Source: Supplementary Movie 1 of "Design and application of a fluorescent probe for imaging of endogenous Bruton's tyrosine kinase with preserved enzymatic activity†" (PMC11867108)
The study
The authors design small-molecule fluorescent probes for Bruton's tyrosine kinase (BTK), a kinase important in B cells. The probes are built on the BTK inhibitor evobrutinib and carry a green BODIPY dye. They are designed to attach the dye to cysteine 481 of BTK and then release the inhibitor part. The authors test the probes on purified protein and in cells, without genetic tagging.

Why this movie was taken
It belongs to the first live-cell imaging test of one probe, Evo-2. Living Ramos cells, a human B-lymphocyte line that expresses BTK, are filmed by confocal microscopy with Evo-2 (500 nM in the matching figure). The cells have not been stimulated. There is one panel and one colour: green is Evo-2 fluorescence, excited at 488 nm. Green shows where the dye is; by itself it does not tell bound from unbound probe. No other structure is stained. No clock or scale bar is visible in the frames seen, and the frame interval and exact moment of probe addition are not given.

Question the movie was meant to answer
Does the probe's fluorescence in the cells change after it is added, over what time, and where in the cells is it found?

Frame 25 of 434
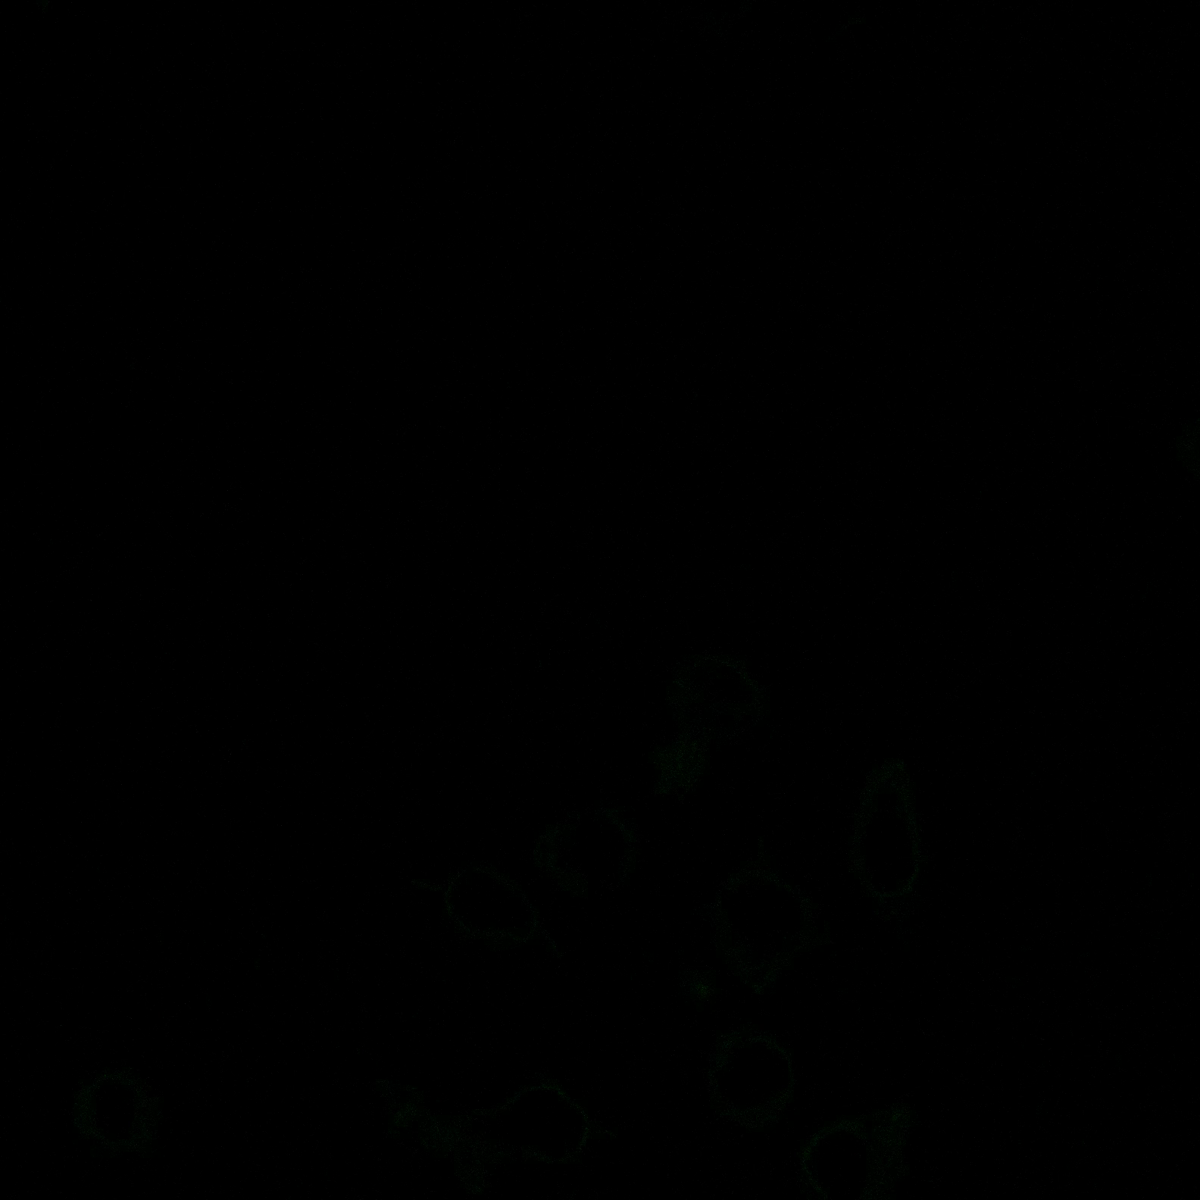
These Ramos B lymphocytes carry BTK, a mainly cytosolic kinase that, in stimulated B cells, is drawn to the plasma membrane when its PH domain binds PIP3, and there relays B-cell receptor signalling to phospholipase Cγ2. The cells are unstimulated, so most BTK should be in the cytoplasm. Evo-2 must cross the membrane and dock in BTK's ATP pocket, where cysteine 481 is meant to take the dye and the inhibitor part is then released, leaving a labelled kinase with its pocket free. The movie asks how fast dye signal builds and where.

The cells have just begun to take up dye. In the opening images they are dark even after strong brightening; by now every cell shows a faint cytoplasmic rim, thicker on one side of some cells, around a large dark interior that is probably the nucleus, which takes up most of a lymphoblast. Several cells extend thin processes or ruffled, spread edges, so they are probably attached and motile.

Because the same cells start dark at the same display setting, this rim is mostly newly arrived probe, with little room for autofluorescence, though the dark display could hide a trace. Dye in internal membranes, which lipophilic BODIPY dyes often enter, could give the same pattern as labelled BTK. A cytoplasmic location is therefore compatible with BTK labelling but does not demonstrate it.

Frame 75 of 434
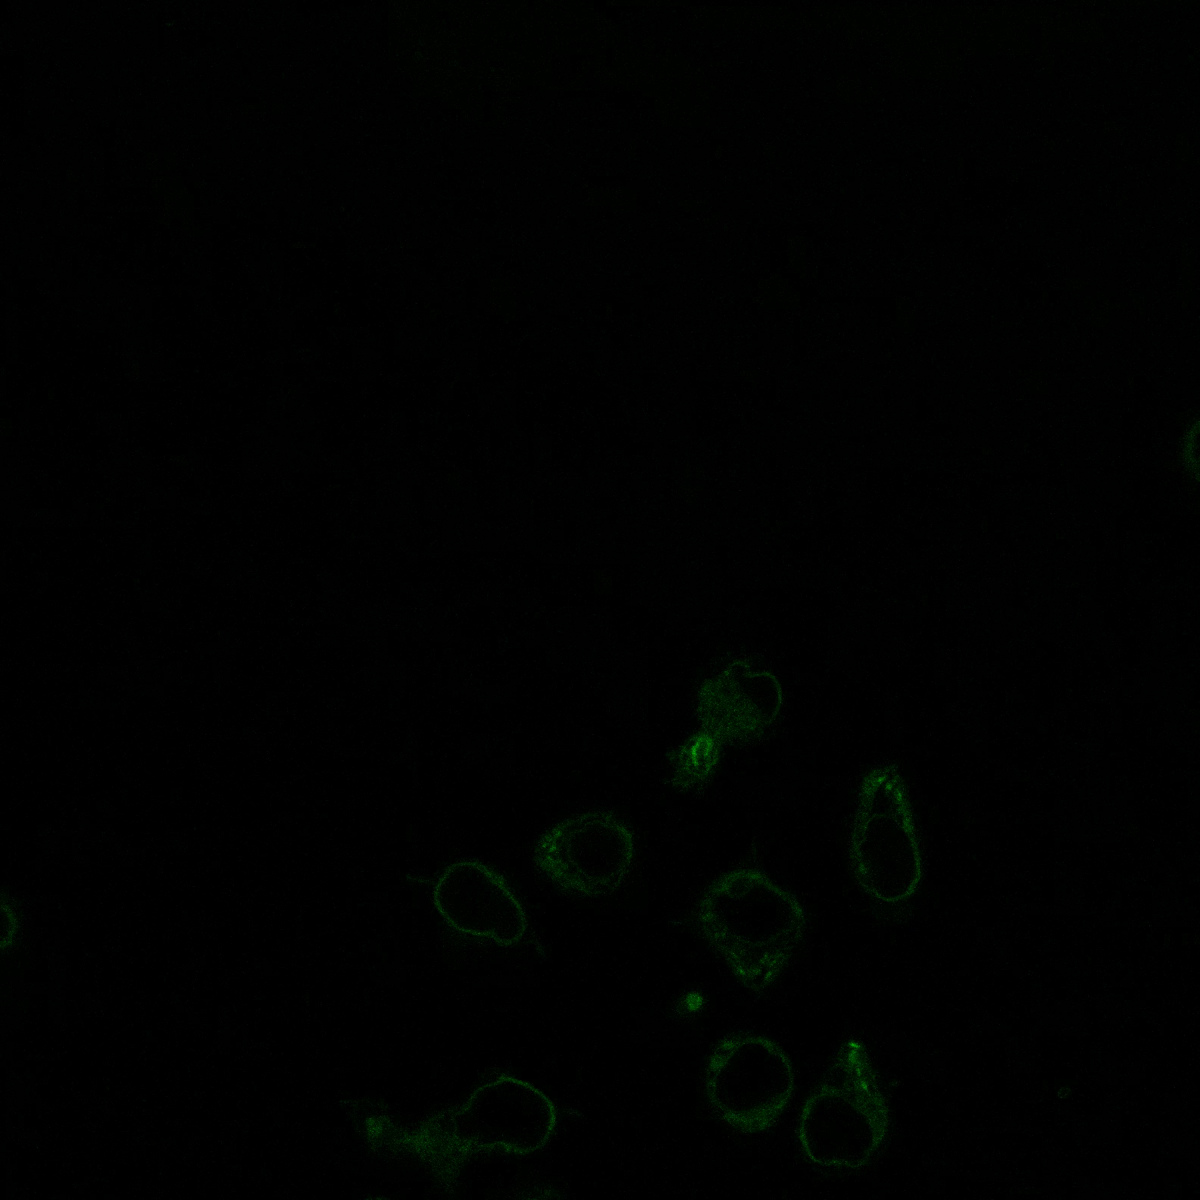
The Ramos cells are accumulating Evo-2 dye. Signal climbs in every cell, gently at first and then clearly faster, to about six times its level at the previous note, and is still rising, while the medium stays nearly dark. The gentle start probably reflects probe still spreading to the cells. Entry through the plasma membrane followed by retention inside probably explains the rise, whether by reaction with BTK Cys481, other protein binding or partitioning into membranes.

The dye is also becoming unevenly distributed. It marks a thin line around the dark interior, supporting its identity as the nucleus, and collects in patches in the thicker cytoplasm on one side, where lymphocytes usually keep their Golgi and many other organelles. The fine processes stay dim. Freely cytosolic BTK should look smoother, so part of this signal is probably dye in the ER, nuclear envelope or other organelles. The pattern alone cannot separate that from labelled BTK.

Most cells hold position, but one rounded cell moves away, so it is probably loosely attached, and a cell at the field's edge moves in with its tapered, dye-rich end in front and its nucleus following.

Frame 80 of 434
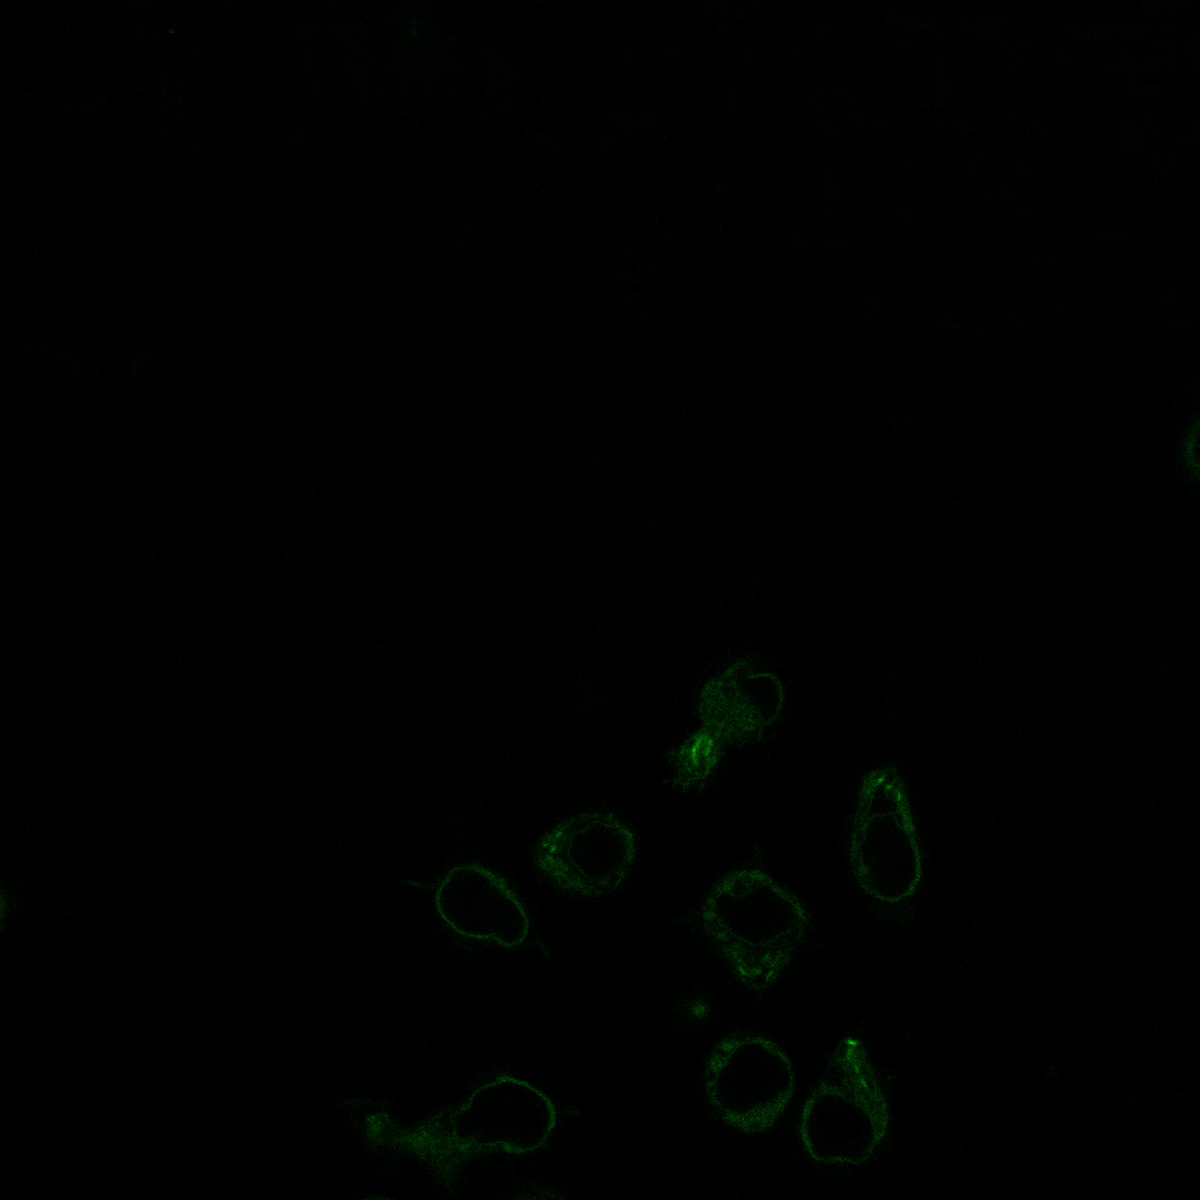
The Ramos cells keep loading Evo-2 dye, gaining about a tenth in this short interval, as fast as before, with no change in overall distribution. The nuclear interior and the medium stay dark.

The internal pattern is clearer. In the tapered side of several cells, the dye picks out short rods and spots, and one cell has a bright spot at the tip of its tapered end. Mitochondria, Golgi and the microtubule-organising centre often gather on one side of the nucleus in lymphocytes, in migrating ones commonly in a trailing tail, the uropod. The cell with the bright tip has been moving with that end in front, so it is not simply a trailing tail. The rods are probably mitochondria or Golgi elements, though no organelle marker confirms this. They shift slightly while keeping their general place, as organelles in living cytoplasm would. This strengthens the earlier view that part of the dye sits in membranes, on top of a more diffuse cytoplasmic signal that could include labelled BTK.

One small isolated body dims and blurs while the cells do not, so it probably left the focal plane rather than lost dye.

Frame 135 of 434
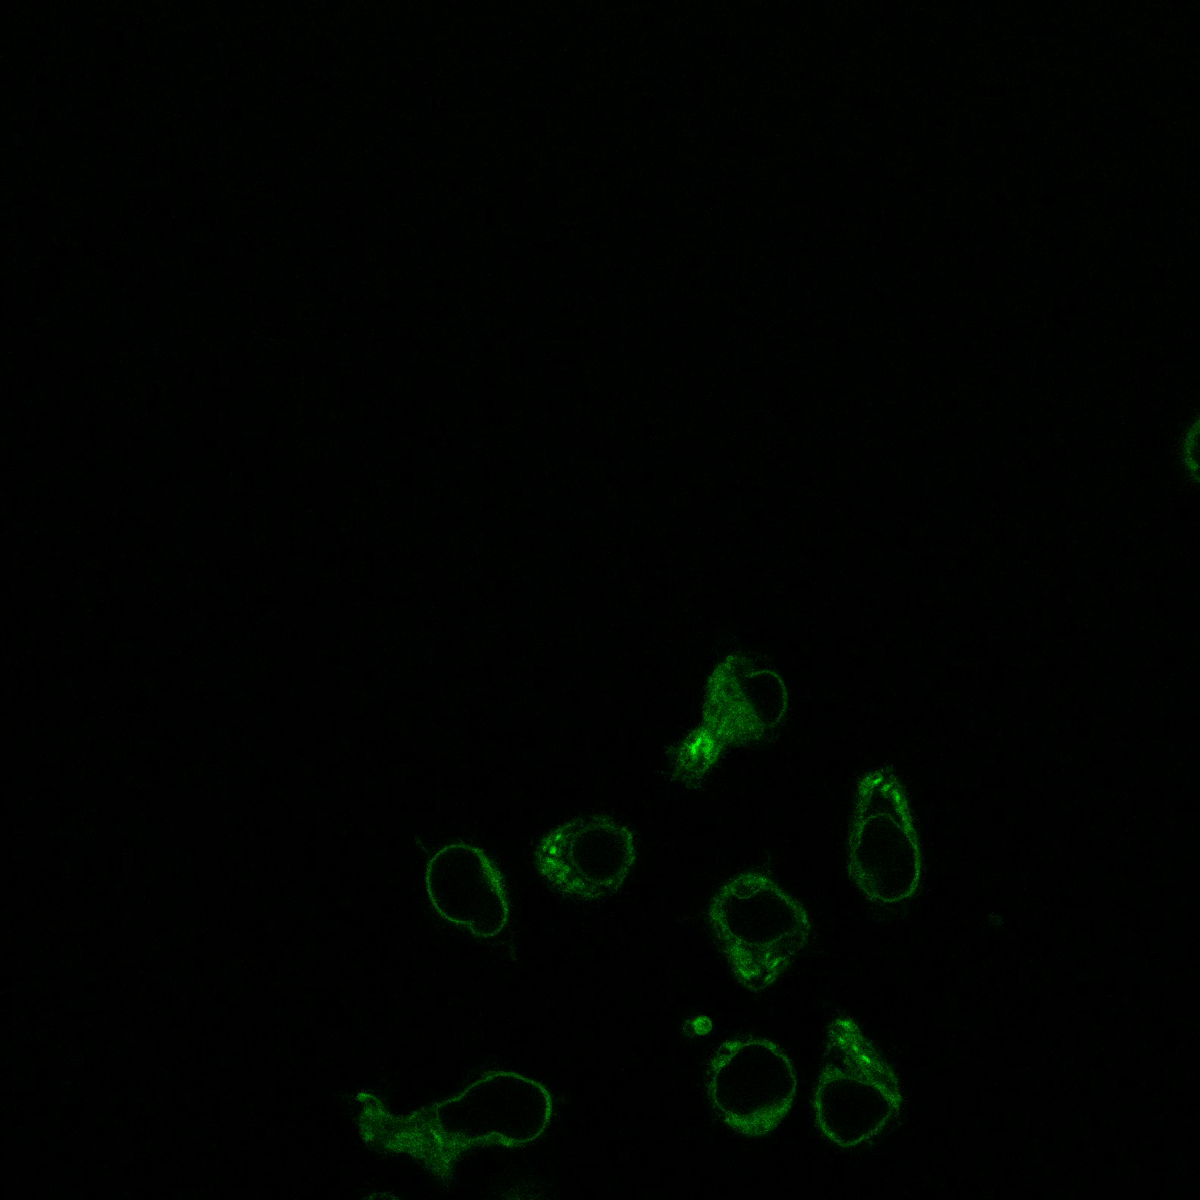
The Ramos cells are still loading Evo-2 dye. Signal rises steadily in every cell to clearly above its earlier level, with no plateau, so entry and retention have not reached balance. The diffuse cytoplasm, the rods and spots, and the line around the nucleus all brighten together, suggesting that the same compartments keep filling rather than dye moving from one to another.

The nuclei remain dark even as the cytoplasm brightens. A small, freely diffusing dye should pass through nuclear pores, so most of the visible dye is probably held in membranes or on proteins. BTK, at about 77 kDa and mainly cytoplasmic, would fit, but so would organelle membranes, and the persistent rods favour some of the latter.

The cells stay motile: one turns and shifts, and two reshape their tails, one losing its bright tip spot. The small isolated body returns as a sharp ring, supporting the focus explanation; it is probably a vesicle or cell fragment carrying dye at its edge.

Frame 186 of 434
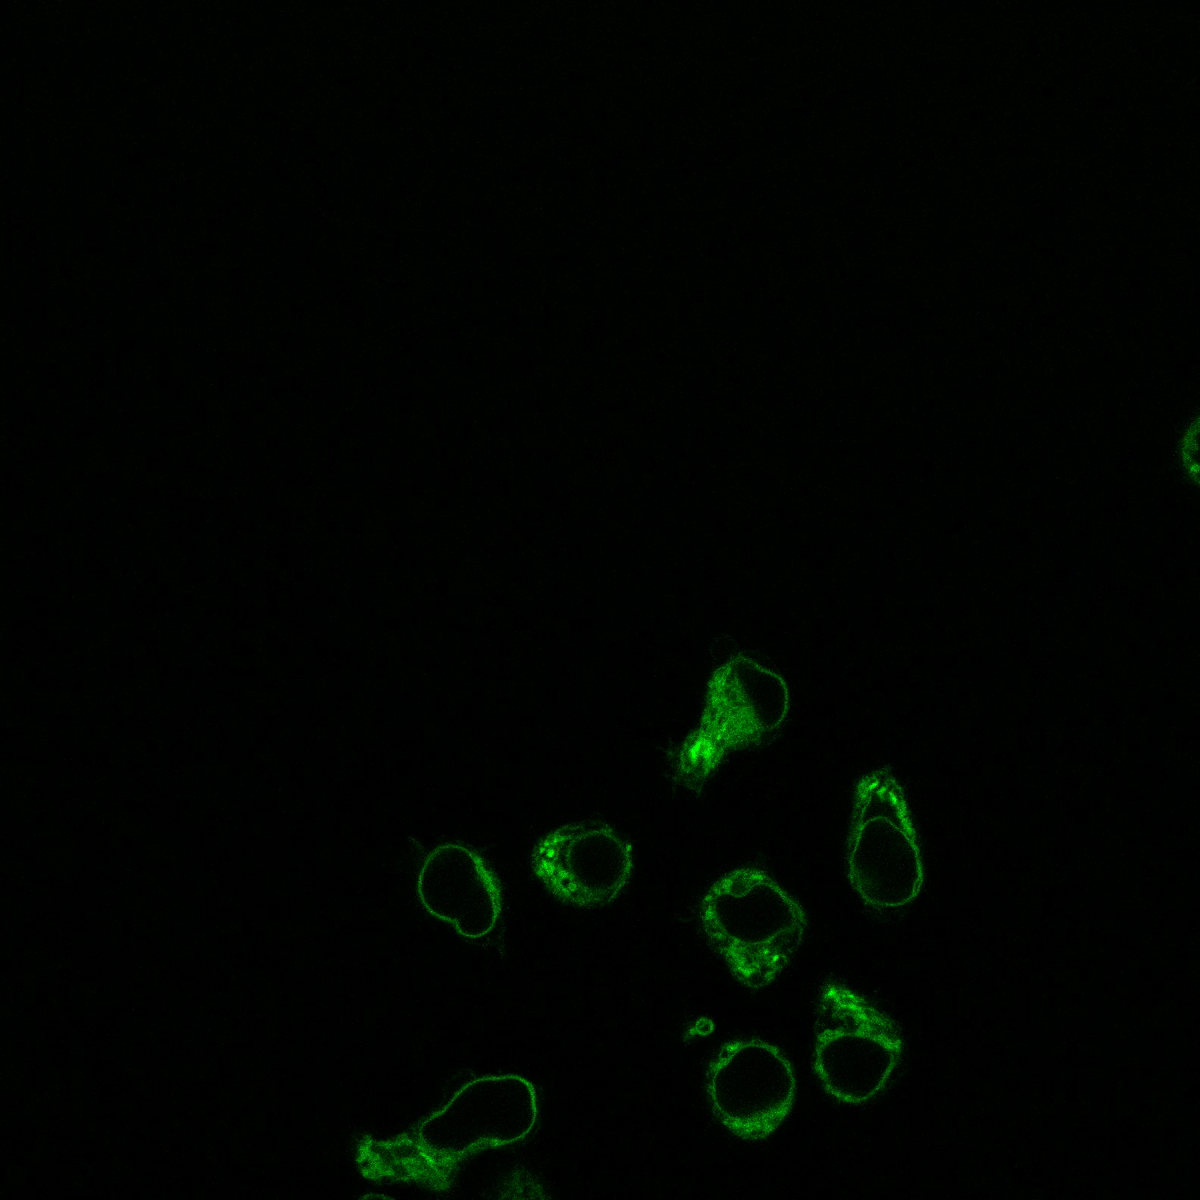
The Ramos cells keep loading Evo-2 dye, rising gradually in every cell with no plateau, so uptake and retention still outpace loss. Cytoplasm brightens most where it is thick, while nuclei stay dark, consistent with dye held on membranes or proteins, which could include BTK.

The round cell with eccentric cytoplasm now shows small round dark holes beside round bright bodies in its organelle-rich cytoplasm. The holes are probably vacuoles or endosomes whose fluid excludes the dye; lipid droplets are less likely, since a lipophilic BODIPY dye should enter them. The small body outside the cells proves to be a cluster of at least two rings that tumbles in and out of focus. Dye at the edges of what are probably vesicles supports some membrane partitioning.

The cell with the tapered, organelle-filled end keeps moving with that end in front, by roughly half a cell width, nucleus following. A uropod trails, so this end is probably not one, though pulling toward an attachment is possible. The elongated cell retracts its thin process into a broader, ruffled end, and a small hazy cell appears at the field's edge. Continued crawling and reshaping suggests the cells tolerate the probe so far.

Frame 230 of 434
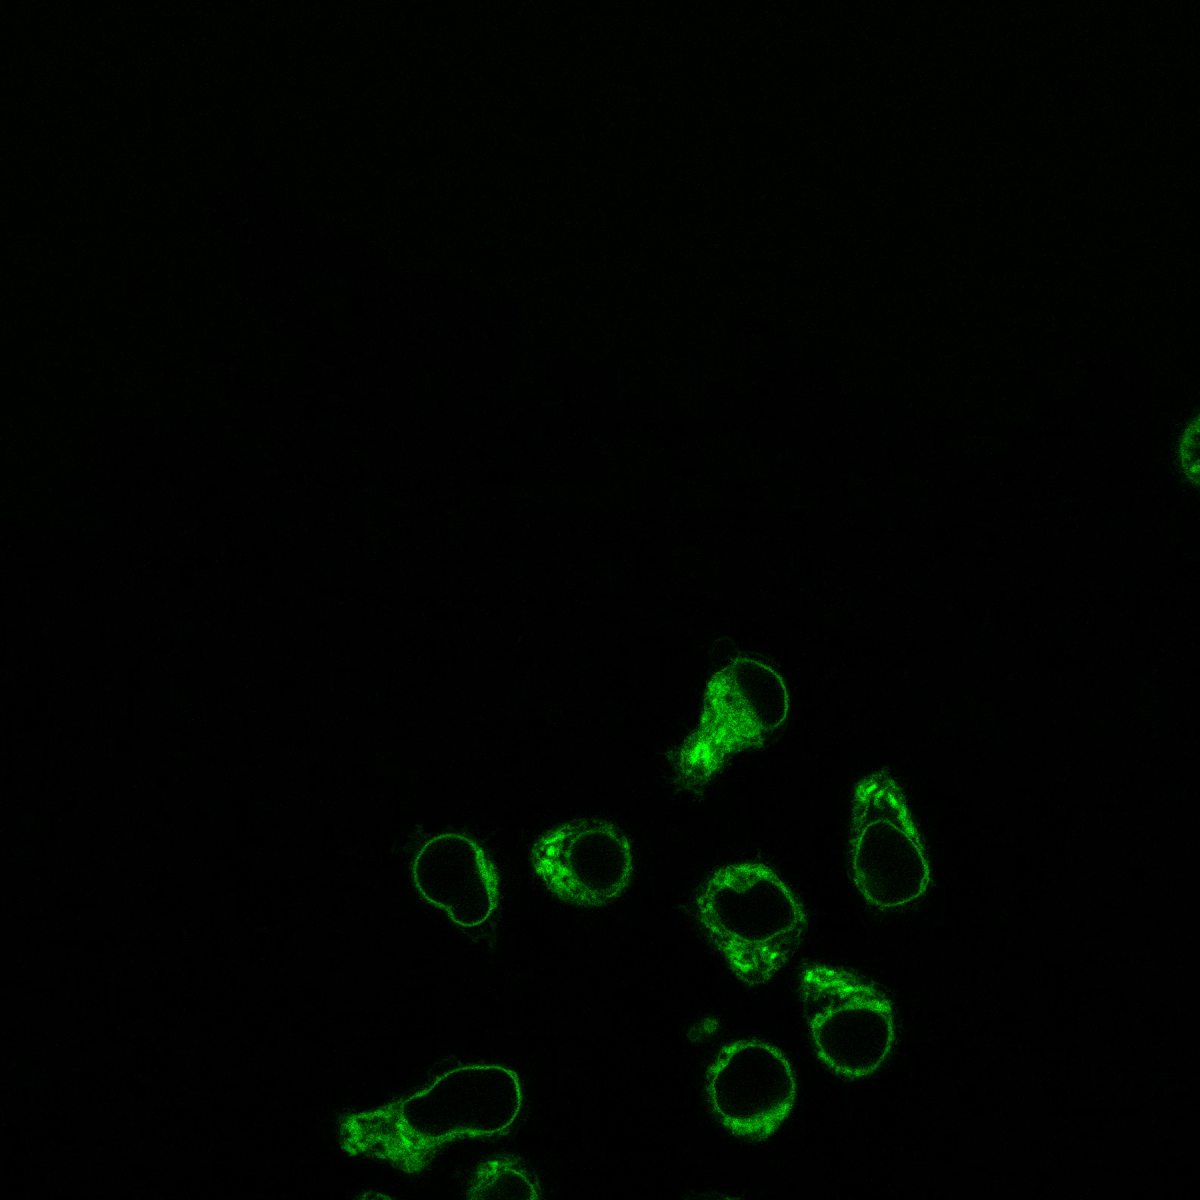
The Ramos cells continue to take up Evo-2 dye, with a rise of about a fifth in the cytoplasm and no clear plateau. The pattern holds: nuclei stay dark, while the nuclear rim and the rods and strands in the thick cytoplasm stand out. Where rim and cell edge can be told apart, as in the tapered cell, the rim forms the more continuous line and the outer edge stays faint. The nuclear envelope is continuous with the ER, so dye is probably held more in internal membranes than at the plasma membrane. Little surface signal also fits unstimulated BTK, but the pattern does not identify BTK as the target.

The cell with the organelle-filled end keeps advancing that end first, its nucleus following. The elongated cell with the ruffled end now shifts the same way, its organelles again leading, unlike a trailing uropod. The small cell that had appeared as haze at the field's edge moves farther in, and its nucleus and rim come into focus. Sustained movement shows that loading has not stopped motility.

